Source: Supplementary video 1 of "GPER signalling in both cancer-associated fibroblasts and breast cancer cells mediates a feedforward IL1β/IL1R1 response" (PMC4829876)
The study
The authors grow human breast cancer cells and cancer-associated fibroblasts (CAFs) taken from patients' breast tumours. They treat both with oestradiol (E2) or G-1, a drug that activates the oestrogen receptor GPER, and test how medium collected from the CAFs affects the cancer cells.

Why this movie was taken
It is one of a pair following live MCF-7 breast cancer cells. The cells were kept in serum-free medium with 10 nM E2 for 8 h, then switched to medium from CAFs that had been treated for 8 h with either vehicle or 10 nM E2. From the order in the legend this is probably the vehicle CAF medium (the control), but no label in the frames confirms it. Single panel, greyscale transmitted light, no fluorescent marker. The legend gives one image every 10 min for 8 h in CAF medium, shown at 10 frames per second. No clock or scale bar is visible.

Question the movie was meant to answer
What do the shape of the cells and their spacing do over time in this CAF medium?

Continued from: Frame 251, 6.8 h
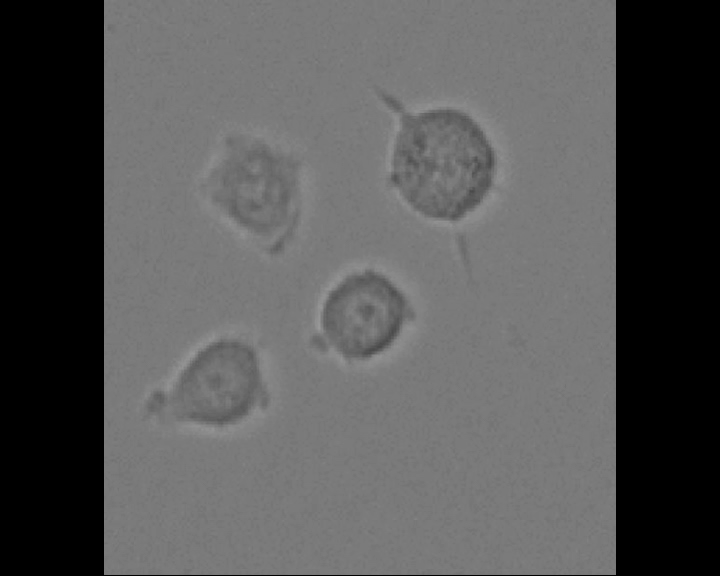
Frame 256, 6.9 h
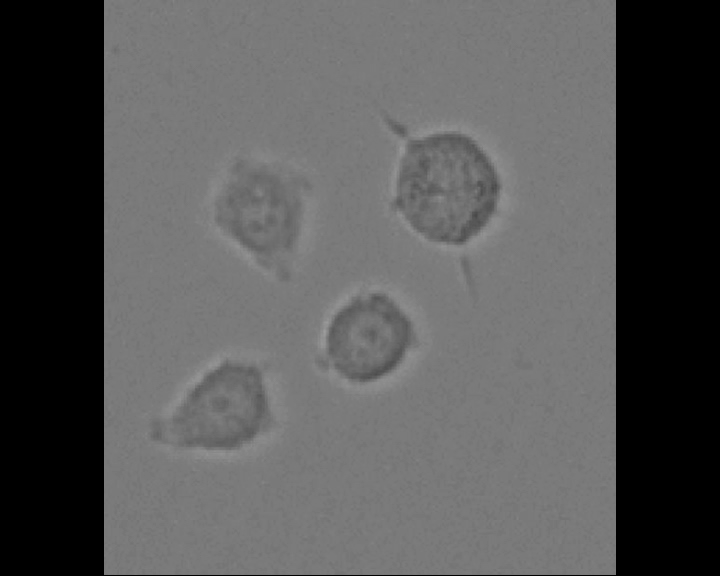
The upper-left and lower-left cells turn folded edge material into thin tapers within about ten minutes. In the upper-left cell, the curved rim disappears and a pale web ending in a small dark spot occupies nearly the same place relative to the body. This supports a folded lamella opening out, with its tip perhaps weakly attached; a small knob also rises at the upper inner corner.

The lower-left cell fills the narrow gap behind its outer knob, so the body now runs continuously into a blunt tip that has barely moved relative to the cell. Cytoplasm has probably entered a held protrusion. Its inner lobe flattens as its upper edge becomes pointed, so polarity is still uncertain.

The middle cell's lower-left lobe shrinks and pales while its upper edge becomes notched by small lobes, another shift in protrusion site. The large cell becomes slightly more angular, perhaps through uneven cortical tension, but its two processes largely persist. Cells and specks move together, without contacts or clear migration.

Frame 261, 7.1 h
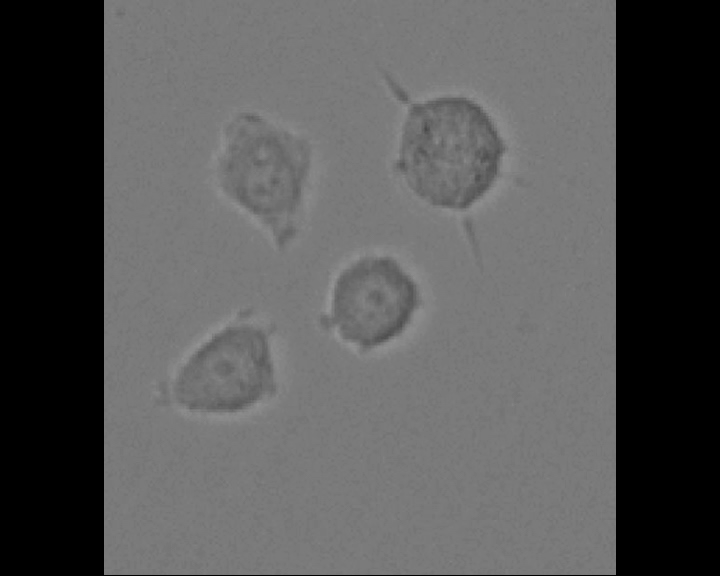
The lower-left cell gives up the narrow tip it had just filled but not its elongation. The end of its body becomes smooth and blunt, while faint, ragged remnants stay where the tip was relative to the cell. Cytoplasm has probably been pulled out of the tip faster than the weakly attached margin could follow. The body nevertheless remains drawn out along the same direction, about 1.4 times as long as wide, so the axis set up by that protrusion outlasts the protrusion itself. A small lobe rises on its upper edge, away from the old tip.

The upper-left cell extends its margin further. A thin border now stands out around its denser body, with a folded rim at the top and a veil replacing the inner-corner knob. Its lower web keeps its place and its tip thickens into a dark bar, so this attachment has lasted a little longer.

The middle cell's upper notches smooth out, its lower-left lobe darkens on a short stalk, and a small point forms below. The large cell's two processes persist. Cells and specks shift together, with spacing unchanged and no contacts.

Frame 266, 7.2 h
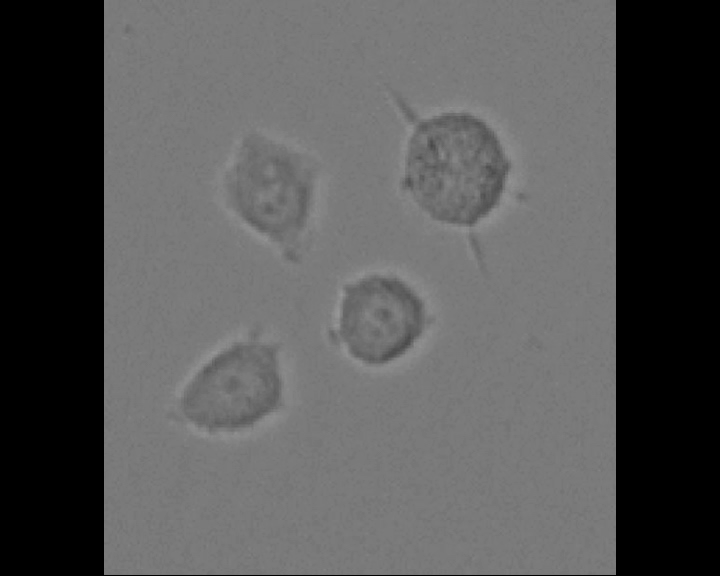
The upper-left cell is incorporating its thin upper margin into a flatter, more angular shape. The folded rim at its top has disappeared, its edge now runs straight to a pale inner corner, and its dense centre stands out less from the margin. The folded lamella has probably opened out or flowed back into the body. Its lower tip keeps its place relative to the cell while the dark bar shrinks to a spot, so this probable attachment persists, though with less folded membrane.

The middle cell switches sites again: its lower point disappears, a knob rises at its upper-left corner, and a faint lobe appears on the opposite flank, while its lower-left lobe narrows. The lower-left cell's old outer remnants fade and its upper lobe pales, but its body does not refill the former tip.

The large cell's lower process now appears to reach nearly to the body, favouring a hidden base over severing. Cells and specks shift together, with no contacts or clear migration.

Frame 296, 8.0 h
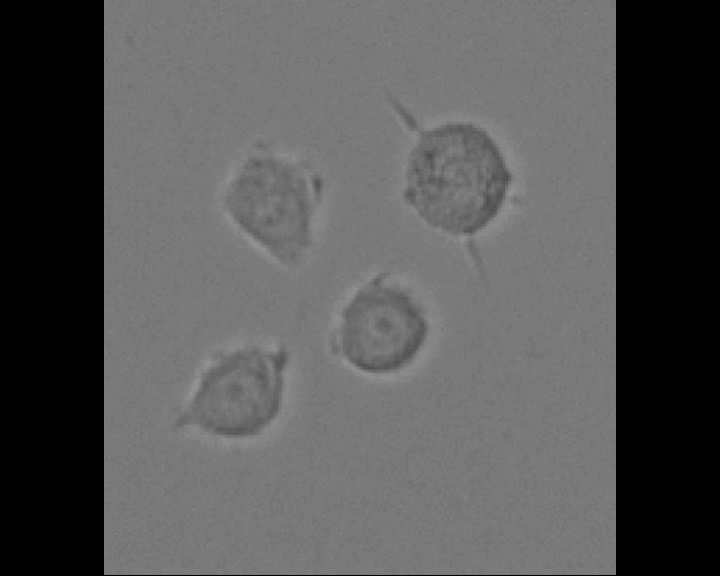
The small cells raise their largest folded ruffles of this stretch and keep none of them as spread area. The middle cell builds a broad ruffle over its upper edge in about half an hour, then loses it within ten minutes: a small lobe rises at 7.3 h and widens into an arched rim by 7.7–7.9 h, and only a short spike remains at 8.0 h. The pale gap beneath the arch suggests a thin lamella with a folded edge, probably pulled back because it never anchored firmly.

The upper-left cell does the same at its inner upper corner, where a thick dark crescent stands at 7.6 h, opens into a looped rim by 7.7 h and has faded by 7.9 h; a new bar follows on the inner flank at 8.0 h. Its lower tip also folds and unfolds, then fills by 8.0 h. The lower-left cell loses its elongation by 7.7 h as a knob grows at its upper inner corner. That knob thickens by 8.0 h, when a thin outer spike appears abruptly, so the cell again has two competing ends.

The large cell stays round with two processes held, while a faint bead beyond its opposite side moves in toward the body and fades. By the end spacing is nearly unchanged and no contacts have formed; without the paired movie, none of this can be assigned to CAF factors.

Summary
Each MCF-7 cell balances actin-driven protrusion against actomyosin contraction, and adhesion decides which new edges last; this mechanism is inferred, as no molecule is labelled. The three smaller cells keep protruding but rarely hold what they gain. Lobes, folded veils and thin sheets form and collapse within one to three images. The upper-left cell spreads most around 1.4–2.0 h, reaching about 15% above its starting area, shrinks to about 10–15% below it near 6.0 h, and then recovers. The lower-left cell fills a tapered tip at 6.9 h and loses the tip by 7.1 h, but stays elongated until about 7.3 h. The middle cell switches sites throughout and loses a broad arched ruffle at 8.0 h. The large granular cell's body shrinks slightly while its processes are drawn in: the right-hand one almost disappears by 5.0 h, the upper one ends at roughly half its opening length, and after about 4.7 h the remaining two mostly hold.

The time base has a fault that matters. The images from 2.6 to 4.6 h are those from 0.0 to 2.3 h shown again, so no cycle or regrowth happens there. Only 42 different images exist. At the legend's 10 min per image they cover about 7 h, and the time labels are stretched to match a longer file.

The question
In this medium the cells keep changing shape but remain mostly compact, and their spacing hardly changes. Distances between cells differ between the first and last images by at most about a fifth of a small cell's diameter, most by less than a tenth, and background specks shift with the cells. The closest approach, between the upper-left and middle cells at 0.8 h, still leaves about a sixth of a cell diameter. No contacts form and no cell clearly migrates.

The movie answers the descriptive question clearly for four cells, but the effect of CAF factors only partly. In the paired movie the cells are already flatter, with broad lamellae, in the first image; two marked cells begin in contact, move apart and later lie edge to edge again, and one draws out a long process. That contrast is in the direction of more spreading, but because it is partly present at the start, and only a few cells are shown in each, it cannot all be credited to the medium. The identity of the medium here is unconfirmed, and with no junctions at the start, loss of cohesion could not be tested.

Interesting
First, ruffles repeatedly fold and reopen without moving the cell. Weak or short-lived adhesion probably limits movement more than actin assembly does. In fish keratocytes, low adhesion makes cells small, round and slow, with highly variable protrusion and retraction (PMC3086868), which fits, although those cells do crawl. I am confident of the turnover, moderately of the cause. Paxillin and LifeAct imaging on dishes with different fibronectin or collagen densities would test it.

Second, some protrusion sites recur: the lower-left cell's outer side and the upper-left cell's inner flank are active at 0.0, 0.8, 5.4 and 8.0 h. Local Rac activity or surviving adhesions could provide a memory. Confidence is low to moderate. Edge maps from many cells, with a Rac biosensor, could separate memory from chance.

Third, beads on the large cell's processes travel inward, by nearly one body radius over seven images on the right-hand one, while the cell rounds and does not divide. This favours retraction fibres being drawn in over exploratory growth, with moderate confidence. Why this cell retracts is unknown: it could be in a different cell-cycle state, polyploid or stressed. DNA-content and cell-cycle reporters, with actin and tubulin labels, would distinguish these.

